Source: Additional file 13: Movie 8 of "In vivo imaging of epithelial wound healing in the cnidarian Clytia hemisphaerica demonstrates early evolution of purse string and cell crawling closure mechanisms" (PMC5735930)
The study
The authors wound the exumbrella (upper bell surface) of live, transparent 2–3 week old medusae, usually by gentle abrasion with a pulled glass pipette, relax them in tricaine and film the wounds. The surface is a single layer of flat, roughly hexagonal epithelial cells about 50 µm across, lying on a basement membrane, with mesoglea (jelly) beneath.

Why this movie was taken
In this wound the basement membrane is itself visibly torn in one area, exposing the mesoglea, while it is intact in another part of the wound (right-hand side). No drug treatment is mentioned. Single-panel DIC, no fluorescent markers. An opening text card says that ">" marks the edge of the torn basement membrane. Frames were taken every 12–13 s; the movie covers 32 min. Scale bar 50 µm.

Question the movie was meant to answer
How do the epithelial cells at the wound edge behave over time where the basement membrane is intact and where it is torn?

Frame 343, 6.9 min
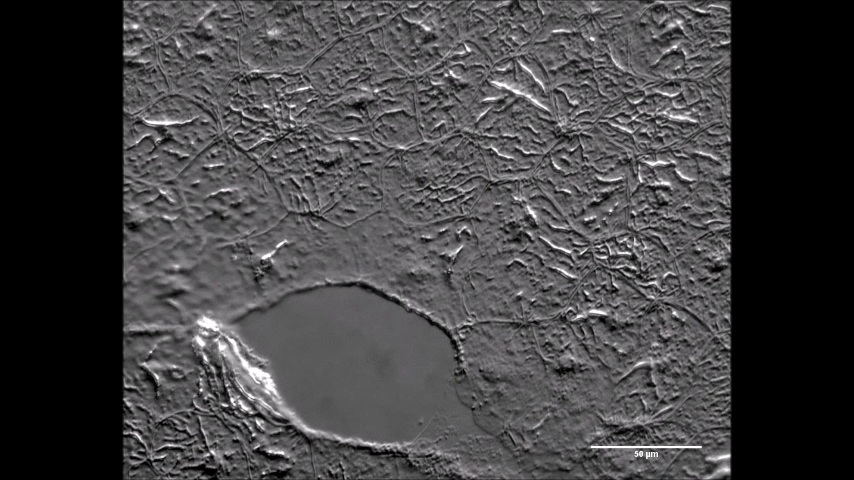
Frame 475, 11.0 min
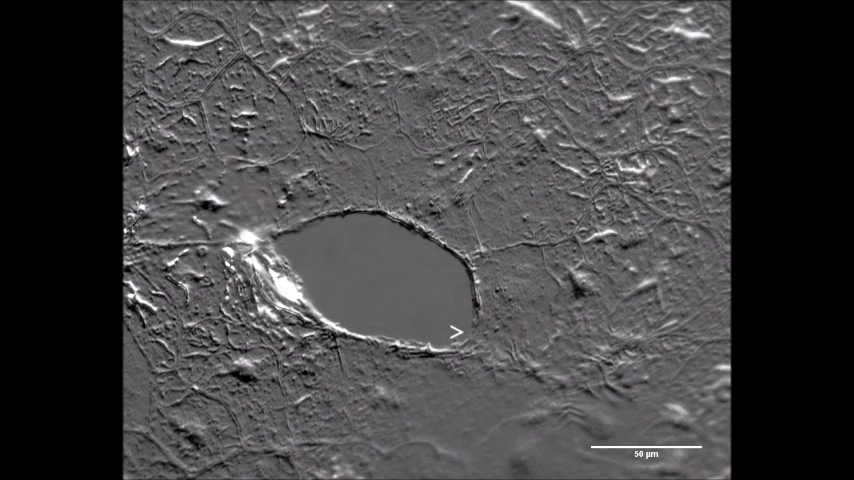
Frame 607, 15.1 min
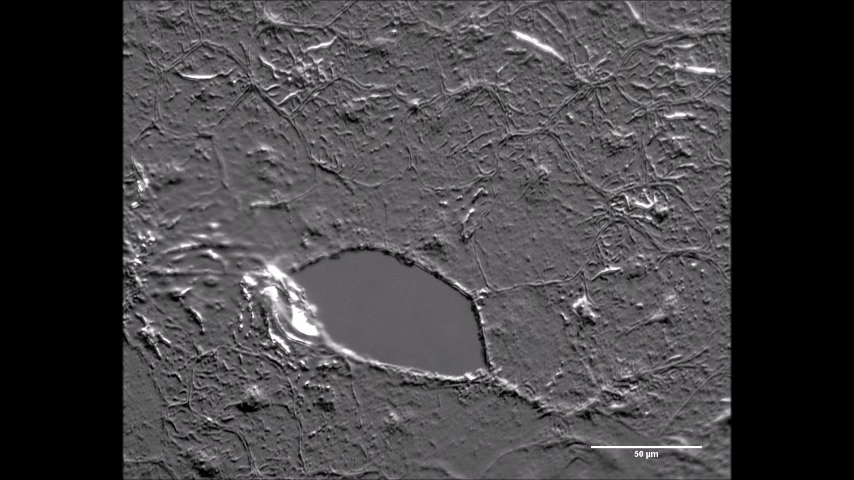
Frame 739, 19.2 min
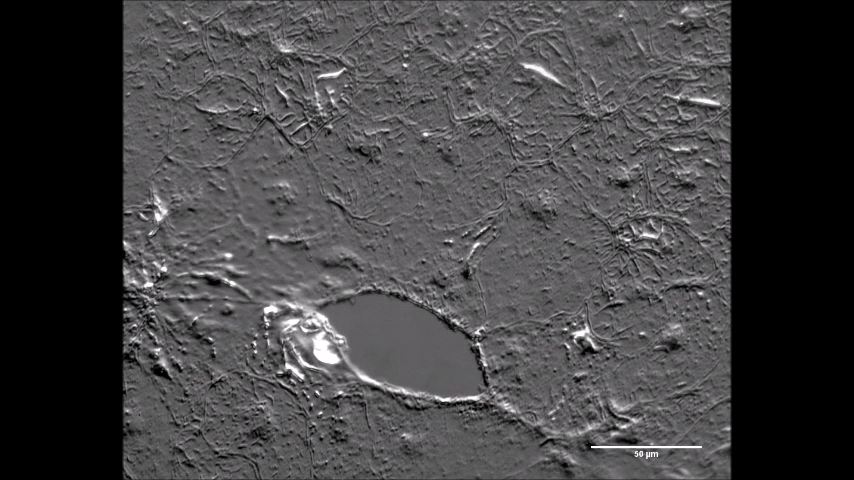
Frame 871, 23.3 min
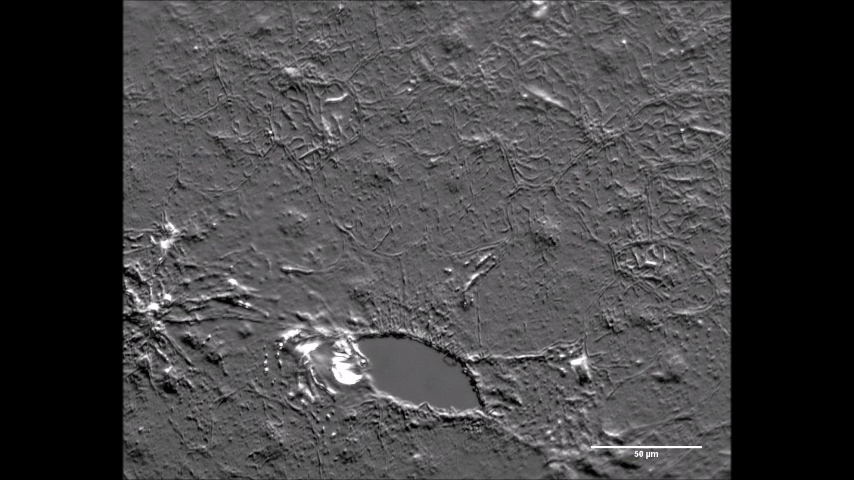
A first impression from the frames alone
Closure stalls for about three minutes after the epithelial ring is completed, then restarts. Seen: the tear narrows more and more slowly until about 12.3-12.5 min, when the last bare strip is covered. It then holds its size to about 15.5 min and shortens steadily afterwards. Decaying recoil does not restart, so the second phase is probably active. Inference: contact between the two crawling fronts, or loss of the last lamellipodia, may release or complete a contractile ring. The three-minute delay could be the time needed to join the ring across the new seam. Coincidence with the end of passive relaxation, or a delay timed from wounding, fits equally well in one wound.

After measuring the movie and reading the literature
Jellyfish wound hole pauses before final closure
In one of two torn jellyfish skin wounds examined, a hole through to the jelly shrank, nearly stopped for about three minutes just after crawling cells covered the last bare strip beside it, and then shrank again at about its former speed.

Where the jellyfish's basement membrane is torn, epithelial cells cannot crawl, and the source paper says the remaining hole is drawn shut by its contracting rim 'almost immediately' after crawling stops. The first reader saw a pause. In this wound it is real, but the only other torn wound I could measure does not show it: 1 of 2. No label, drug or rim cut is available here, so its cause is untested.

The hole shrank at about 224 um2/min, then lost only 39 um2/min for about 3.3 minutes, then shrank again at 266 um2/min. A three-segment fit places the breaks at frames 525 and 622 and beats smooth curves. No window of the same length after restart ran slower than 199 um2/min. Drift and focus do not explain it. Tracked landmarks outside the hole show inflow of the surrounding sheet falling from 330 to 107 and returning to 322 um2/min. The sheet slowed with the outline, though it never stopped.

The pause begins within a minute of the last bare basement membrane being covered. Before it, the fitted inflow centre lies towards the closing seam at lower right; after it, the centre moves up and then left. I therefore favour, at about even odds, a hand-over: crawling and zippering help pull the sheet until there is nothing left to crawl on, and rim contraction takes over a few minutes later. Against this, the top and left rims were moving inward beforehand, far from any lamellipodia. The slowing also reaches distant tissue, so a coincidental change in tension remains a serious rival, as does outward pull by the contracting seam.

The reader's narrower idea, that the delay is the time needed to join the ring across the new seam, is weak. The rim looks continuous when the pause starts and nothing visible changes when contraction resumes, although DIC cannot show the cable. In the other torn wound, radial puckers appear while bare membrane is still open beside the tear, and the area falls at every sampled point, with two shorter slow stretches in poorly measured frames.

A 2026 Clytia paper already proposes that loss of exposed basement membrane, not contact between lamellipodia, triggers contraction of a cable assembled earlier. Cultured sheets close non-adhesive gaps in a similar sequence, with delays at convex sides. What is left as new is a possible latency of about three minutes, seen once. Timing the restart against strip coverage in many torn wounds, with live myosin, would decide.

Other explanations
1. Chance coincidence: a sheet-wide or whole-animal tension change unrelated to coverage (30 %). For: the slowing spans the field, far tissue included (-1.1 % to -0.07 % per 30 frames); one event; absent in the other torn wound. Against: most of the change is in the hole-centred sink, while uniform convergence is small (-0.05 to -0.23 %/min).
2. Counter-pull by the new seam until it relaxes (12 %). For: the seam line sharpens at frames 525-561; right-rim radius holds at 33.0-33.4 um over frames 555-627. Against: surrounding inflow falls instead of being redirected along the seam.
3. Time to join the ring across the seam, the reader's inference (a sub-case of the hand-over, about 12 % as the specific reason for the delay). For: order of events. Against: the rim outline looks continuous by frame 525 with no visible change at 627, though DIC cannot show the cable; in Movie 2 puckering precedes full enclosure.
4. Passive recoil ending, then contraction at a fixed time after wounding (8 %). For: steep early decline. Against: a smooth decay does not give the kink. Wounding time is not given, so the timed-start part cannot be tested.
5. Imaging artefact, focus, drift or repeated images (2 %): steady drift, similar sharpness, new image every 6 frames, independent tissue tracking.

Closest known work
PMC13329811 (opened; Clytia, Mol Biol Cell 2026) is nearest: an actomyosin cable surrounds the wound but does not contract while lamellipodia extend; loss of exposed basement membrane, by coverage or damage, is the proposed trigger, and lamellipodial contact is rejected as the trigger. Same: coverage comes before contraction. Differs: passages read give no multi-minute pause in torn wounds. Left as new: only the size of the pause, in one wound.
PMC5735930 (source, opened): abrupt crawling-to-purse-string switch; no pause in passages read.
PMC4309897 (opened in passages; cultured sheets over non-adhesive gaps): purse-string closure of non-adhesive gaps after cells occupy adhesive ground; movement is delayed at convex sides before a circular cable forms. Similar sequence; different cause, system and time scale.
PMC10620158, PMC4510701 and PMC12527913: search summaries only.

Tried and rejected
Automatic texture segmentation of the Movie 2 tear failed before about frame 241 because membrane and mesoglea look alike; replaced by a polar rim finder with hand-read centres, which still leaks at the faint membrane edge. Main-movie segmentation fails after about frame 960 and at frame 453; these were dropped. In Additional file 11 it fails after refocusing at frame 103. Exponential, quadratic and quintic fits describe the kink worse. Radii at the lower-right corner are noisy and were not used. The inflow centre during the stall wanders (2 right and 20 above, then 22 left and 7 above) because the flow is weak; no meaning was drawn from it. Fig. 8 was too coarse to time a pause.

